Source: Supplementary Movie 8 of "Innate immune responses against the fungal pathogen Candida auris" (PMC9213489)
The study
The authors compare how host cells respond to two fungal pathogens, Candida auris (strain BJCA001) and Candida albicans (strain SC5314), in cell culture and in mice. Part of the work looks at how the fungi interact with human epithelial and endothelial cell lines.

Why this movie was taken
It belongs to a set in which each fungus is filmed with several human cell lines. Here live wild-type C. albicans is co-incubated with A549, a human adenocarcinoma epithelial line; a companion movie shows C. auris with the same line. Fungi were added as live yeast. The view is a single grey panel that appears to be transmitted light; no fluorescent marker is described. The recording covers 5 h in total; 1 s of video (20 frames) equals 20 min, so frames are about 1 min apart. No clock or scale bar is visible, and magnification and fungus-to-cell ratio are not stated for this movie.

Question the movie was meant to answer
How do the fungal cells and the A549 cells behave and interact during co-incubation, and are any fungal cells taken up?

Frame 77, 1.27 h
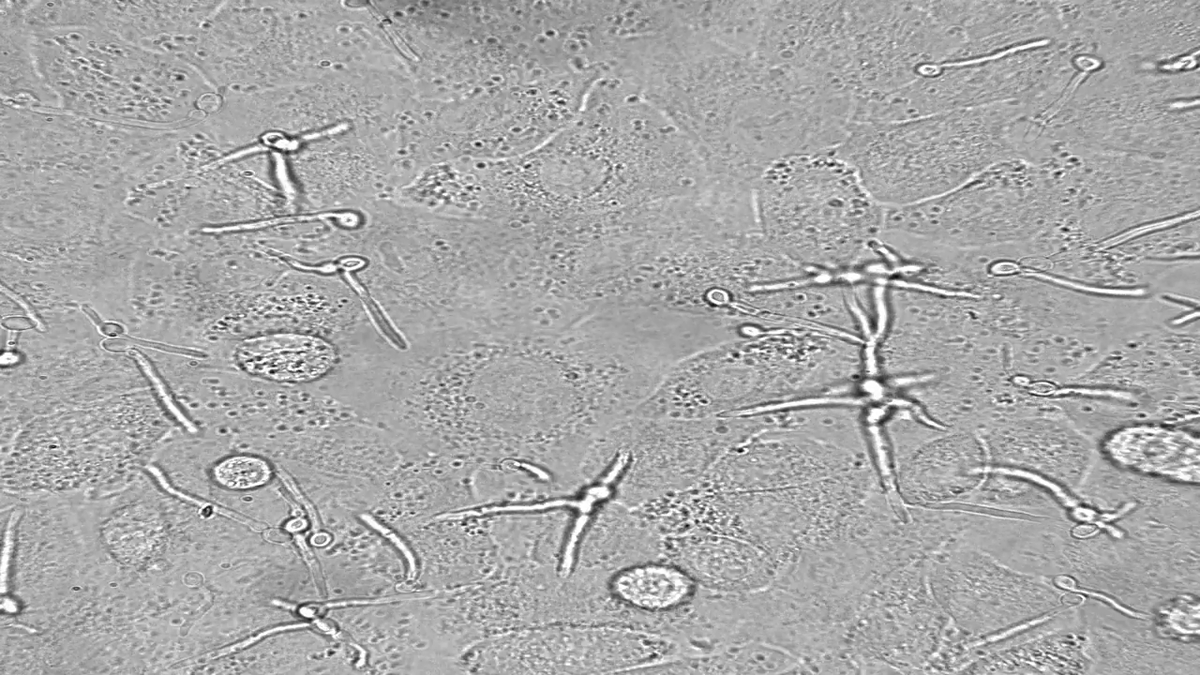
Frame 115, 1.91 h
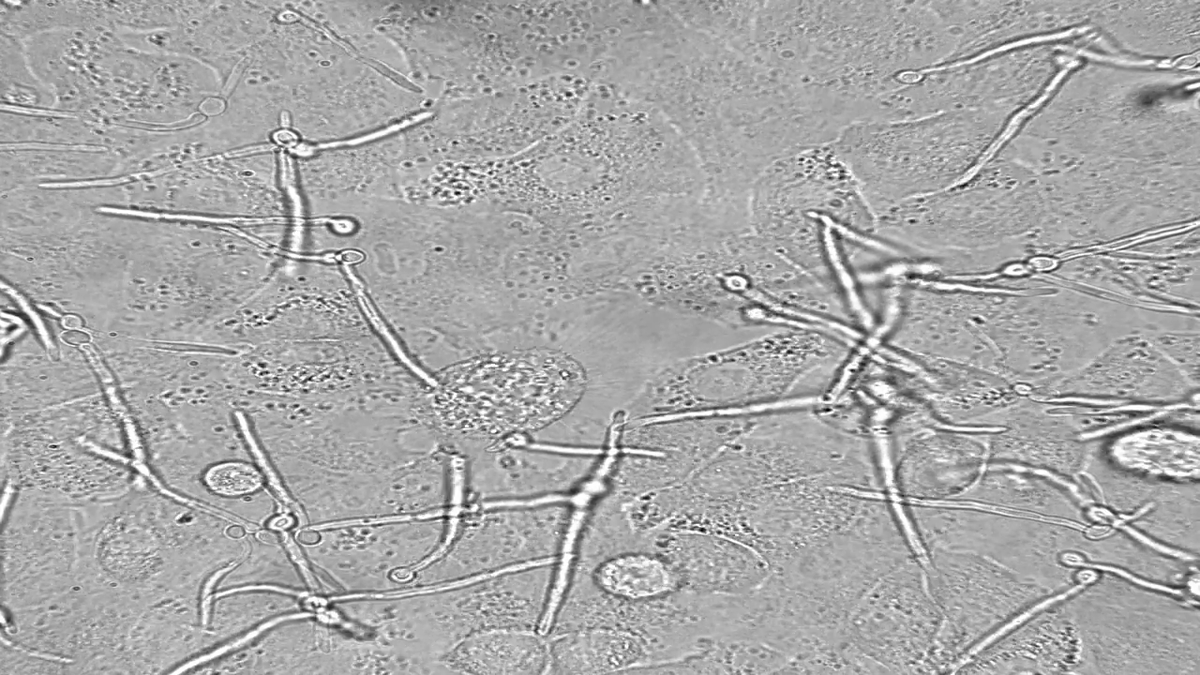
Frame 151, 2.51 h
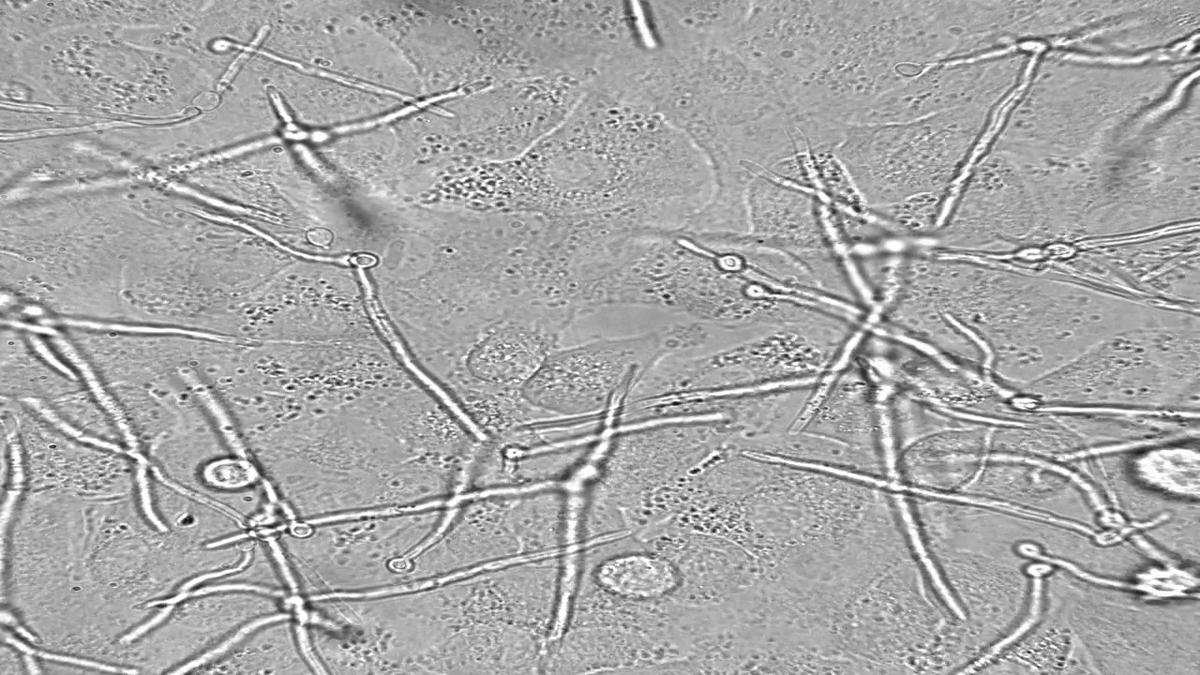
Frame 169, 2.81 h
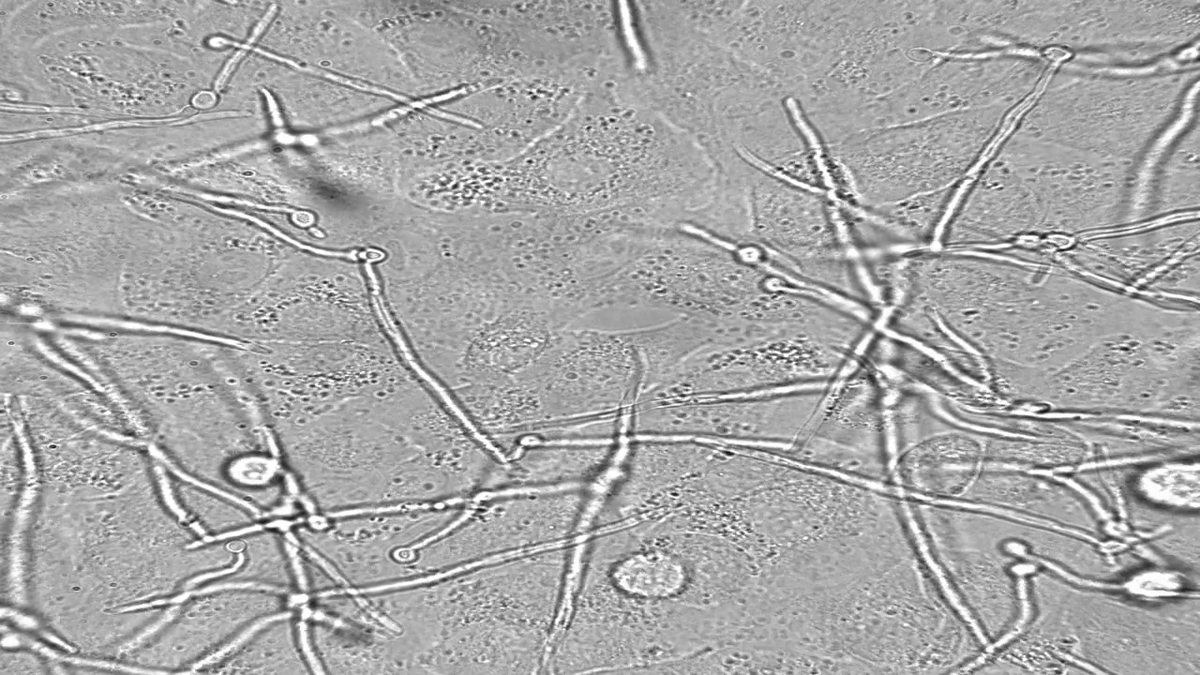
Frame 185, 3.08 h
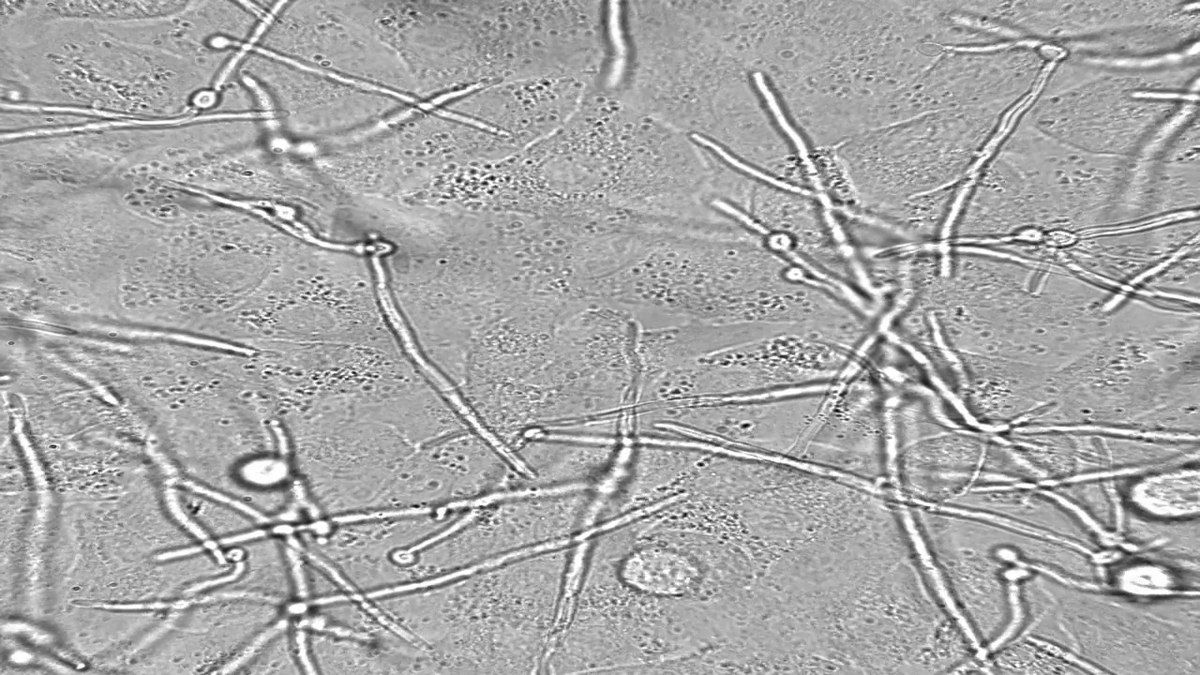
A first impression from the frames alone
A host cell rounds and splits into at least three bodies with a hypha lying among the lobes. Seen: a broad cell draws in from about 1.6 h, becomes a compact sphere by about 2.1 h, breaks into about four blebbing lobes by about 2.2-2.3 h, and leaves at least two pale outlined bodies plus a granule-rich one, which flatten rather than swell. The hypha tip is at the margin before the split. Known: A549 and other cancer cells sometimes undergo multipolar mitosis without any microbe. Inference: either the cell was already polyploid (it looks large before rounding) or a rigid filament disturbed spindle shape or furrow placement. A stiff fungal filament changing the geometry of division would be unusual and could matter for aneuploidy at infected surfaces. This is one event, so chance is the default.

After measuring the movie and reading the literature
A large cancer cell divides four ways
One unusually large human lung cancer cell, with fungal filaments at its edge, pinched into four lobes at once, two of which seem to have merged again; the likeliest reason is that the cell already had extra division poles, but this was not tested.

What caused this division cannot be tested here: nothing labels DNA or spindles, and no A549 movie lacks fungus. What happened can be seen.

One broad A549 cell near the centre loses its nuclear outline at about frames 88-92, rounds by about frame 120 and starts to furrow at 127-128, some 40 minutes later. It pinches into four lobes at once at frames 133-136. Outline tracing at frame 128 puts the dips at 32, 106, 202 and 288 degrees. The lobes bleb, flatten and respread, as dividing cells do. Two upper lobes become separate cells. The two lower ones lose their boundary by about frame 142, giving probably three bodies, although the hypha hides part of this.

Did the fungus do it? Probably not. The cell's rounded diameter is about 88 pixels, against 60-75 in five other dividing A549 cells, although a flatter cell would also look wider. A large nuclear area is visible from the first frame, judged by eye. The long hypha lies in one of four clefts, and the deepest early furrow is where no filament touches.

Some evidence goes the other way. The hypha meets the visible margin at about frames 94-104, but the thin edge is invisible before about frame 92, so earlier contact is possible. A germ tube, its yeast and an out-of-focus hypha also lie at or near the lower edge.

Of 11 divisions followed, one was four-way (one of seven in A549). Five of five other cells with fungal contact divided in two, but only one of these had a hyphal tip on it, and that was a HeLa cell. These counts cannot give a rate or rule out an effect.

The source paper does not mention host mitosis in the passages searched; its movies are cited for uptake, and Fig. 2, Supplementary Fig. 5 and the review file add nothing on it. Multipolar division of tetraploid cells is established (PMC3208627). The nearest result is a chrysotile-treated lung cancer cell whose four daughters merged in telophase (PMC3071733).

What is left is narrow: whether the hypha helped one furrow fail, as asbestos fibres can (PMC5355243). I found no such report for Candida, but one unlabelled cell cannot establish it. Histone and tubulin labels, with many divisions scored for contact and ploidy, would decide. I score this as a real multipolar mitosis of a familiar kind.

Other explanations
1. Filaments set the number of poles: about 5%. For: the tip is at the margin before furrowing and lies in one cleft; germ tube, yeast and a second hypha sit at or near the bottom edge, one near the 106-degree dip; earlier contact with the unseen thin edge is possible. Against: the 288-degree furrow has no filament near and the 32-degree one none touching; nuclear area was already large at frame 1; 0 of 5 contacted cells were multipolar. Not tested by labels or by a fungus-free movie.
2. Pole number intrinsic, but a filament helped one furrow fail, as long asbestos fibres can: about 10%. For: the two lobes that seem to refuse are those beside the hyphal tip and the adherent yeast. Against: refusion of lobes in multipolar telophase is already described (PMC3071733); n = 1; the hypha's height relative to the cell is unknown.
3. Bipolar division plus large anucleate lobes: about 7%. Against: lobes are similar in scale and granular, at least three respread, and small blebs are seen separately. Without a DNA label it is not excluded.
4. Two overlapping cells dividing together: about 3%. Against: one nuclear area and one continuous outline before division.
5. Death: about 2%. Against: lobes flatten, spread and persist.
6. Artefact or splice: under 1%; the sequence is continuous frame by frame, and the stretch changes shape but not lobe number. The remainder is unassigned.

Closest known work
Nearest, PMC3071733 (opened, passages): lung cancer HK2 cells with chrysotile. Same: time-lapse of a cell entering anaphase as four daughters that merge in telophase, and tripolar divisions where two of three daughters fuse. Differs: mineral fibres for 24-48 h, tubulin label; that four-way case ended as two cells, here probably three bodies.
PMC3208627 (opened): tetraploid cells divide multipolarly; a tetrapolar spindle with one centrosome per pole is shown in MEFs. Differs: induced tetraploidy, no microbe; ploidy here is inferred.
PMC5355243 (opened): asbestos causes cytokinesis failure, and binucleate products later divide multipolarly. Differs: two cell cycles, whereas the hypha here arrives around the same mitosis.
PMC3291658 (opened): Cryptococcus neoformans induces macrophage aneuploidy. Differs: no hypha, no filmed multipolar division in the passages read.
Abstract only: PMC13325660, PMC2289843, PMC10193975 and PMC3538680, PMC4910772.
Left as new: only the juxtaposition of a living hypha with a four-way division, in one cell. Two searches on Candida and host mitosis returned no such report; that is a limited search of titles and abstracts.

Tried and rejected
Frame averaging and temporal variance over frames 114-126 to find a cross- or Y-shaped plate: nothing clear; not validated on a bipolar A549 cell, so the absence does not count. Nuclear size comparison: outlines too faint to measure, so the large nucleus is an impression by eye. Outline tracing from frame 129 locks onto the hypha and was discarded. First placement of the tracer in Movie 7 missed the cell and was repeated. The third HeLa cell of Movie 10, ambiguous when sampled coarsely, proved bipolar. My earlier wording that the hypha arrived only after loss of the nuclear outline was withdrawn: the thin edge is not visible before about frame 92. A multipolar rate with and without contact was not calculated: 1 of 6 contacted and 0 of 5 not clearly contacted is too few.

